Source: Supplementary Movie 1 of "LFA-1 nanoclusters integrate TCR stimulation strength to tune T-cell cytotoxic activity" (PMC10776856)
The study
The authors use human CD8+ T cells, expanded in culture from healthy donors' blood, to study how the strength of T-cell receptor (TCR) stimulation relates to the adhesion integrin LFA-1, contact with target cells and cytotoxic activity. The targets are P815 cells, a mouse line, coated with anti-CD3 antibody, which stimulates the TCR; the coating concentration sets the stimulation strength.

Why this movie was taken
It illustrates the time-lapse assay used to measure individual T cell-target contacts. T cells are labelled with CMFDA (green). P815 cells are unstained, seen in brightfield, and precoated with 1 µg/ml anti-CD3. Propidium iodide in the medium (red) enters cells whose membrane is compromised and reports cell death. Cells are in fibronectin-coated wells at 37 °C and 5% CO2, on a spinning disk microscope. Single small field, brightfield and fluorescence overlaid; 1 image per min, printed clock in hr:min, 00:00 to 01:39. Scale bar 10 µm.

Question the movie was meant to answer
How do the T cells behave around the coated target cells, how long do any contacts last, and does propidium iodide signal change in any cell, and when?

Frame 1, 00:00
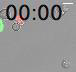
Redirected killing is the process being probed here. P815 cells can hold anti-CD3 through their Fc receptors, so a human CD8+ T cell that touches one has its TCR engaged whatever its natural antigen specificity. In CTLs generally, TCR signalling switches LFA-1 to a higher-affinity state. The integrin then binds ICAM-family ligands and helps seal a synapse, into which perforin and granzymes are released. The coating concentration, 1 µg/ml here, sets how strongly that chain is driven. Contact duration reads out adhesion, and propidium iodide reaching nucleic acids reports loss of membrane integrity, a late sign of damage rather than the moment of lytic hit.

At the start, one CMFDA-labelled T cell lies partly inside the field at its edge, with no clear contact with a target. A separate unlabelled, rounded cell at the opposite lower corner excludes propidium iodide, so its membrane is intact; it is probably a P815 target. Near the T cell, propidium iodide already marks a compromised cell or remnant beside a small, unstained round body. That death predates the recording, so this T cell cannot be credited with it. The clock hides part of this group and another possible cell, so contacts there cannot be judged.

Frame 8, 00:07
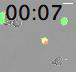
A second CMFDA-labelled T cell has come in from the field edge opposite the first. Its step of about 19 µm between 00:02 and 00:03 is faster than T-cell crawling, so it was probably carried in before it settled, unless the cell at the edge was a different one. It is tapered at 00:03-00:04, then rounds up and nearly stops, still excluding propidium iodide. TCR engagement generally delivers a stop signal, but no target is clearly visible against this cell at 00:07, so it may simply be pausing on the fibronectin. The first T cell stays at its edge, joined at times by what looks like another; both lie near the small unlabelled body, which excludes propidium iodide, but the clock hides any contact.

The propidium iodide-positive remnant left within the first minute, so it was probably loose. The body positive for both CMFDA and propidium iodide at 00:07 also appears abruptly, probably a dead T cell drifting in rather than a new kill.

The lower-corner unlabelled cells shift and change outline quickly. Under this labelling scheme they are probably P815 cells, which would then be active cells and not passive targets.

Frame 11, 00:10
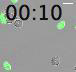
The T cells are still searching, and none has clearly formed a stable contact with a target. The second T cell, which had rounded up, drifts slowly for two minutes, then shifts further and becomes slightly elongated, covering about 5 µm in all. Its earlier halt was therefore probably a pause in migration rather than a TCR stop signal, which would usually hold a T cell against its target.

More CMFDA-labelled cells appear at three edges. One advances several micrometres into the field between 00:09 and 00:10, while another seen at 00:09 is gone from that spot a minute later, so encounters can be brief. The edge T cells stay near the small unlabelled body, now clearly round. Such persistence could reflect LFA-1-mediated adhesion, but the clock still hides the interface.

The body positive for CMFDA and propidium iodide is gone by 00:08, supporting a loose dead cell. The visible unlabelled cells still exclude propidium iodide, so no killing is evident.

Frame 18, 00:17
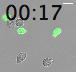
A T cell has now found the small round unlabelled body, the first encounter in the open where the interface can be followed. This CMFDA-labelled cell, probably the one seen at the lower edge at 00:10, skirts the field edge and then heads inward at roughly 7 to 9 µm/min, typical of amoeboid T-cell crawling. By 00:16 it is close beside the body and at 00:17 lies directly against it, rounder. It has slid along the body rather than anchoring, so this may be early scanning, before TCR-driven LFA-1 adhesion arrests it, or just a passing touch.

The second T cell keeps drifting at about 1 µm/min, alternately rounding and elongating without a partner.

Two unlabelled cells also crawl, one tapering into a tail, the other entering and covering about 8 µm/min. By the labelling scheme these are most likely P815 cells crawling on the fibronectin, although a poorly labelled T cell cannot be excluded. If so, both partners in this assay move, and targets can approach T cells as well as the reverse. No visible cell clearly gains propidium iodide.

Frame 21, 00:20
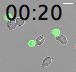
The first clearly visible T cell-target conjugates are probably forming. The roaming T cell leaves the small round body by 00:18, so that was only a passing touch. It and an unlabelled cell crawl toward each other and meet by 00:19. At 00:20 they are still together, although the unlabelled cell has advanced about another 7 µm while the T cell has slowed to about 4 µm/min. The T cell may be held or partly towed by early LFA-1-ICAM adhesion, but one minute cannot establish arrest. Mouse ICAM-1 is reported to bind human LFA-1 (PMC5742583), so such a bond across species is plausible.

The nearly stationary second T cell gains a partner differently: an unlabelled cell, visible near the edge at 00:19, crosses about 10 µm in a minute and reaches it at 00:20. Here the probable P815 cell does the travelling.

Both pairs exclude propidium iodide, so no lysis is visible. Brief propidium iodide signals near the field edge at 00:18 and 00:20 arise away from these contacts, probably from drifting dead material.

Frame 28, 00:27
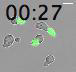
A T cell has now arrested on a target. The formerly roaming T cell has kept its unlabelled partner since 00:19, about 8 min, and has moved only some 4 µm since 00:20. It now overlaps the partner, with a thin process trailing on its far side. This fits a TCR stop signal sustained by LFA-1 adhesion, though neither is imaged.

The second T cell's contact failed first: its partner crawled off by 00:22, brushed the arrested T cell's target at 00:23 and returned to the second T cell by 00:24, then crawled around it. By 00:27 the T cell is stretched toward the partner's rear, suggesting adhesion strong enough to resist pulling.

The first T cell has moved inward and from 00:24-00:25 touches what is probably the small round body it has stayed near since the start, though the clock hides part of the exchange.

No conjugated cell shows a clear rise in propidium iodide. The arrested T cell's target carries a faint tint from about 00:24, absent from the second T cell's partner, so an early slight leak is possible. Strongly positive material at 00:21-00:24 changes place from minute to minute and is probably drifting debris.

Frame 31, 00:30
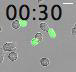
Three T cells now hold targets at once, and the arrested T cell may already be slightly damaging its own. Its contact has lasted about 11 min since 00:19, with little displacement. The faint propidium iodide-like tint within the partner persists through 00:29-00:30 without brightening. In other work, targets attacked by CD8 T cells can take up a little propidium iodide that stays dim and cytosolic, well short of the bright nuclei of lysed cells (PMC3171411). A limited perforin leak of that kind would fit, but the tint is close to the colour noise around these cells and does not show killing.

The second T cell's adhesion is winning the tug-of-war. Its partner pulls in its leading end and rounds up by 00:29, still joined to the stretched T cell by a narrow link, consistent with LFA-1 holding under tension. Rounding alone does not imply a hit, because a lone unlabelled cell loses its tail and rounds too.

The first T cell's partner is now visible, an intact round cell held side by side from 00:28 to 00:30. Other unlabelled cells without T cells keep moving.

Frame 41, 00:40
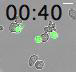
The second T cell has probably delivered a lethal hit to its target. The partner, still round at 00:30, loses its smooth outline at 00:31, is a shrunken, irregular body against the T cell by 00:32, and by 00:40 is a spread cluster of small blebs. It is in view in every minute, so this is one cell collapsing, about 8 min after lasting contact. Such blebbing suggests granzyme-triggered, caspase-driven apoptosis, although reversible blebbing is possible. A propidium iodide tint appears there between 00:32 and 00:37, strongest at 00:36, then is lost by 00:38-00:40, perhaps a brief leak. The T cell stays with the remains and rounds up, its tether now slack.

The arrested T cell has held its target about 21 min. The faint tint fades at 00:33 and is strongest around 00:36-00:37 without brightening steadily; the target stays round, so slight leakage is possible but death unproven.

The first T cell holds its small partner until about 00:38-00:39, while a large unlabelled cell comes alongside. By 00:40 it overlaps the large cell and has the small body only at its edge, partly under the clock. Unlabelled cells without T cells remain intact and motile.

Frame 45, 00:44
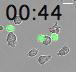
Three T cells stay engaged, but the tightness of their contacts differs. The arrested T cell has held its target for about 25 min. The pair shifts only about 3 µm, bringing the target close to the second T cell by 00:44. The target stays round, and its faint propidium iodide tint still fluctuates, so lysis remains unproven.

The second T cell stays attached to its blebbed target, as adhesion outlasting a lethal hit would predict. The remains keep changing shape and show a tint at 00:42 and 00:44 but not 00:43, which could be slight leakage or noise; they do not stain as a lysed cell would.

The first T cell overlaps the large unlabelled cell until 00:41, then lies beside it while that cell elongates. By 00:44 they touch only end to end, so adhesion here has not immobilized the target and may yet fail. The small round partner it held earlier is left behind, still rounded and without convincing dye, so some 15 min of contact there ended without visible lysis.

Targets without T cells remain intact; one enters and crawls roughly 10 µm/min.

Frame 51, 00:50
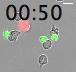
The third contact is proving durable. The first T cell appears to keep its large partner for about 11 min, since 00:39, though at 00:45 the two barely touch. As the partner rounds up, shifts toward the edge and crawls back, the T cell moves with it, swinging to its rear by 00:50. Adhesion, probably LFA-1-based, seems to hold without immobilizing the target.

The arrested T cell passes 31 min on its target, which stays round with no lasting propidium iodide rise. The second T cell still holds its blebbed target, about 18 min after the collapse, and those remains still exclude any strong dye. A motile unlabelled cell slides past this T cell at 00:45-00:46 at about 9 µm/min and leaves uncaught; an engaged T cell may have its adhesion and secretory machinery polarized elsewhere.

Two unlabelled cells also meet and part within minutes. The strongly propidium iodide-positive bodies at 00:47 and 00:50 appear abruptly, probably drifting dead cells rather than new kills.

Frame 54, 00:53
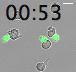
The second T cell's blebbed target is drawing together again. From 00:50 to 00:53 its lobed remains pass through a compact pointed form at 00:52 into a single smooth-edged oval about 6-7 by 9 µm, still against the T cell and shifted toward the arrested one. Bleb retraction could mean that a cell under attack is recovering from vigorous, reversible blebbing. It could equally be the end of the blebbing phase in an apoptotic cell, whose remains stay joined and then swell toward secondary necrosis; truly separate apoptotic bodies would not be expected to reassemble. Propidium iodide would favour the second reading, but the interior tint is no clearer than the noise, so the membrane still appears to hold.

The arrested T cell reaches about 34 min on its round target, also without a lasting dye rise. The first T cell, at about 14 min, stretches while its partner rounds up and shifts, suggesting adhesion under tension.

The large propidium iodide-positive body is gone by 00:51, confirming it was loose. Free unlabelled cells keep crawling, one trailing a thin process.

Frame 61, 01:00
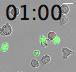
Membrane failure is now visible in the second T cell's target, about 30 min after lasting contact began and some 22 min after it collapsed. The body shifts into the gap between the two central T cells by 00:54. Propidium iodide rises there at 00:54-00:55 and, unlike the earlier flicker, stays in every minute to 01:00, spreading through the again-round body with a dip at 00:58. Collapse first and dye later fits apoptosis advancing to secondary necrosis. The second T cell alone held this target when it collapsed, which favours it as the killer, although the body now touches both T cells.

The arrested T cell's target is round until 00:57, after about 38 min of contact, then shows less and less of itself from 00:58; by 01:00 only irregular dark material is seen over and beneath the T cell. This may be collapse, but a round target pivoting under the T cell would look the same, and a tint at 00:58-00:59 is brief.

The first T cell lets go of its large partner at about 00:57-00:58, after roughly 18 min. That partner moves off intact, so adhesion here did not end in visible lysis. A dimmer, smaller CMFDA-labelled cell moves unevenly, about 15 µm in its first minute and 4-8 µm/min after, so it is probably drifting. A bright propidium iodide-positive body at 00:58 is also a one-minute visitor.

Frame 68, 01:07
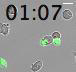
The two central targets do not share one death course: only the second T cell's target has clearly lost its membrane barrier. It retains an uneven propidium iodide signal in every minute from 01:00 to 01:07. By 01:02 it sits on that T cell, clear of the arrested one, which further favours the second T cell as its killer, though not exclusively.

The arrested T cell's target, hidden or irregular at 01:00, is seen again by 01:04 on the T cell's other flank as a rounded body, about 8 µm across at 01:07. Its faint tint is no stronger than before it disappeared, so it gives no sign of new dye entry, about 45-48 min after first contact. Collapse followed by swelling is possible, but a round target that rolled beneath the T cell from one flank to the other explains the sequence more simply. Both T cells stay attached, so dye entry into one target has not prompted its holder to detach.

The first T cell, apparently, moves along the edge without a partner. The dim CMFDA-labelled cell jumps more than 20 µm between 01:00 and 01:01, as drifting material would. Free unlabelled cells remain dye-free.

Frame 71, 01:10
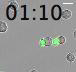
Both T cells stay attached to their targets, and the bonds tolerate movement. The second T cell's dead target swings about 60 degrees around it between 01:07 and 01:10, from the side facing the upper free target toward the flank away from the arrested T cell, without separating. The arrested T cell's target shifts less and ends up beside it with less overlap. A rotating T cell could carry a corpse still bound through anti-CD3 and LFA-1, but drift of a loosely tethered body is possible. Contact alone therefore does not show that the synapse is still active.

Propidium iodide persists unevenly in the second T cell's target without clear brightening, so its membrane stays compromised. The arrested T cell's target has only its longstanding faint tint, roughly 51 min into contact, and remains unproven as a kill.

The apparent first T cell crawls out of the field by 01:10, still unpartnered. Free unlabelled cells remain dye-free; one enters at 01:08 and rounds up by 01:09, showing again that rounding alone does not indicate attack.

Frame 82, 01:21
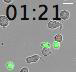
The second T cell's target remains the only one with convincing membrane failure. Its rounded body, still attached after about 57 min, brightens with propidium iodide between 01:12 and 01:21, filling much of the interior from 01:17, apart from a dip at 01:16. The increase since 01:07-01:11 suggests that more dye is reaching nucleic acids as the corpse decays, or that rotation exposes more of its nucleus. The corpse swings back from the T cell's flank at 01:12 to the side facing the upper free target, again showing a bond that pivots without breaking.

The arrested T cell's target vanishes behind or under the T cell at 01:11-01:12 and emerges on its opposite side at 01:13-01:14. No free cell is near enough to have replaced it, so it has probably pivoted beneath the T cell, and contact has lasted about 62 min. It is smooth and without visible dye there, then ragged with small protrusions by 01:21; a tint as faint as its earlier one would be hard to see in this position.

Motile unlabelled cells pass near both occupied T cells without lasting capture, one at about 7-11 µm/min. A newly entered CMFDA-labelled cell remains unpartnered.

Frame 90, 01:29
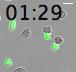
Both occupied T cells keep hold of their targets, and these conjugates behave as linked, mobile units. The second T cell's corpse carries strong propidium iodide at 01:22-01:24, swings between the two T cells at 01:25, and touches both at 01:28. The signal then becomes weaker and patchier, without reaching the level of an intact cell. This contact now exceeds an hour.

At 01:25-01:26 the arrested T cell clearly holds two unlabelled bodies, one small and one rounder. No free cell is seen to join it beforehand, so they are probably pieces of one fragmenting target, although capture of a second target cannot be excluded. Between 01:26 and 01:28 this T cell moves about 6-7 µm with attached material swinging to its far side; by 01:29 one unlabelled body is clear there, without convincing dye. Its arrest is therefore no longer strict.

Another CMFDA-labelled T cell enters at 01:26 and travels at about 4-11 µm/min without capturing a target. Free unlabelled cells remain intact.

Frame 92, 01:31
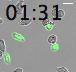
The conjugates at the centre hold while moving, and two patrolling T cells make new contacts. The arrested T cell, clearly no longer arrested, travels about 9 µm in two minutes away from the second T cell, carrying its larger target-derived body at one side of its leading end and a small dark fragment at the other. A weak propidium iodide-like tint over the larger body at 01:30-01:31 would fit late membrane leakage, but it is too close to the noise to prove death. Movement with attached material suggests that the stop signal has waned while adhesion remains.

The second T cell stays put as its dead target pivots about 6 µm around it. Propidium iodide there fades by 01:31; dye rarely leaves nuclear material, so focus or rotation is likelier than membrane repair.

The roaming T cell touches an unlabelled cell at 01:30, but they are apart by 01:31. The lower T cell meets an unlabelled cell entering at the edge and still touches it or a neighbour at 01:31, too early to call adhesion.

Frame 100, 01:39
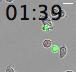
The second T cell's grip on its dead target is finally weakening, about 70 min after lasting contact began. A gap opens at 01:35, closes at 01:36-01:37, is widest at 01:38, and has nearly closed again at 01:39, so the bond is loosening without yet being clearly broken. Propidium iodide returns across the round corpse by then, supporting focus or rotation as the cause of its fading at 01:31. An unlabelled cell advances roughly 10 µm in the last minute to the T cell's other side; whether this becomes a second attack is unseen.

The formerly arrested T cell stays encumbered by target-derived material. A larger unlabelled cell reaches this cluster by 01:35, and dark fragments and an irregular body remain there at 01:39. Fragments probably mask part of its CMFDA, though T-cell damage is possible. Weak, flickering dye leaves its kill unproven.

One patrolling T cell exits alone; the other leaves touching an unlabelled cell. The recording thus ends with one secure target death, long after contact began.

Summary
Anti-CD3 on P815 cells should engage the TCR of any CD8+ T cell that touches them, activating LFA-1 adhesion and directing lytic granules to the contact; neither step is imaged. T cells first searched, with brief touches (00:17). From 00:19-00:20 two formed conjugates with unlabelled, probable P815 cells. One T cell arrested on its target. The other lost its partner by 00:22, regained it by 00:24, and held on while stretched. This second T cell's target collapsed into blebs from 00:31-00:32, drew together at 00:50-00:53, and took up propidium iodide lastingly from 00:54-00:55, most strongly at 01:12-01:24. The arrested T cell's target kept only a faint tint, seemed to pivot beneath the T cell at 00:58-01:04 and again at 01:11-01:14, became ragged or divided by 01:21-01:26, and was carried as that T cell moved; its death is unproven. A third T cell held one small target for about 15 min, then a large one for about 18 min, and left both intact. By 01:35-01:38 gaps opened between the second T cell and its corpse as another unlabelled cell approached.

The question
The movie answers this partly. T cells crawl, touch targets briefly or capture them, and stay with captured ones even as the pairs shift and pivot. Contacts range from a minute or two (00:17, 01:30), through 15-18 min (00:24 to about 00:39; 00:39 to about 00:57), to about 70 min (00:24 to 01:35). The arrested T cell's contact, from 00:19, probably lasted to the end. Propidium iodide convincingly rises in one contacted target: weak and transient at 00:32-00:37, lasting from 00:54-00:55, about 30 min after contact, strongest at 01:12-01:24 and still present at 01:39. Targets released by the third T cell and free unlabelled cells show no convincing rise. Other bright bodies (00:00, 00:50) probably drifted in dead. Compression noise and the clock obscure weak signals and some contacts.

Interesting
First, target collapse (00:31-00:32) came about 8 min after lasting contact and preceded lasting dye entry by about 22 min. This suggests granzyme-driven apoptosis followed by secondary necrosis, so propidium iodide dates killing late. In another human CD8+ system, effector memory cells took a median of 10 min from synapse to caspase activity (PMC9043813). Moderately sure; a caspase-3 reporter in targets with propidium iodide, at higher resolution, would test it.

Second, the second T cell held its target about an hour after collapse and some 40 min after dye entry. Its TCRs may remain bound to anti-CD3 on the corpse, delaying release and serial killing. The persistence is fairly certain, the cause a guess. Adding LFA-1-blocking antibody after collapse, varying the anti-CD3 dose and imaging T-cell calcium would separate adhesion from continued signalling.

Third, similar captures ended differently: one lysed target, one held for most of the movie with only a faint tint, and two left intact after 15-18 min. The tint could be the dim cytosolic propidium iodide reported after sublytic perforin attack (PMC3171411), but it lies close to the noise. T cells may vary in lytic content, or targets in antibody coating. Tentative, from few cells; fluorescent anti-CD3 and a degranulation reporter would help.

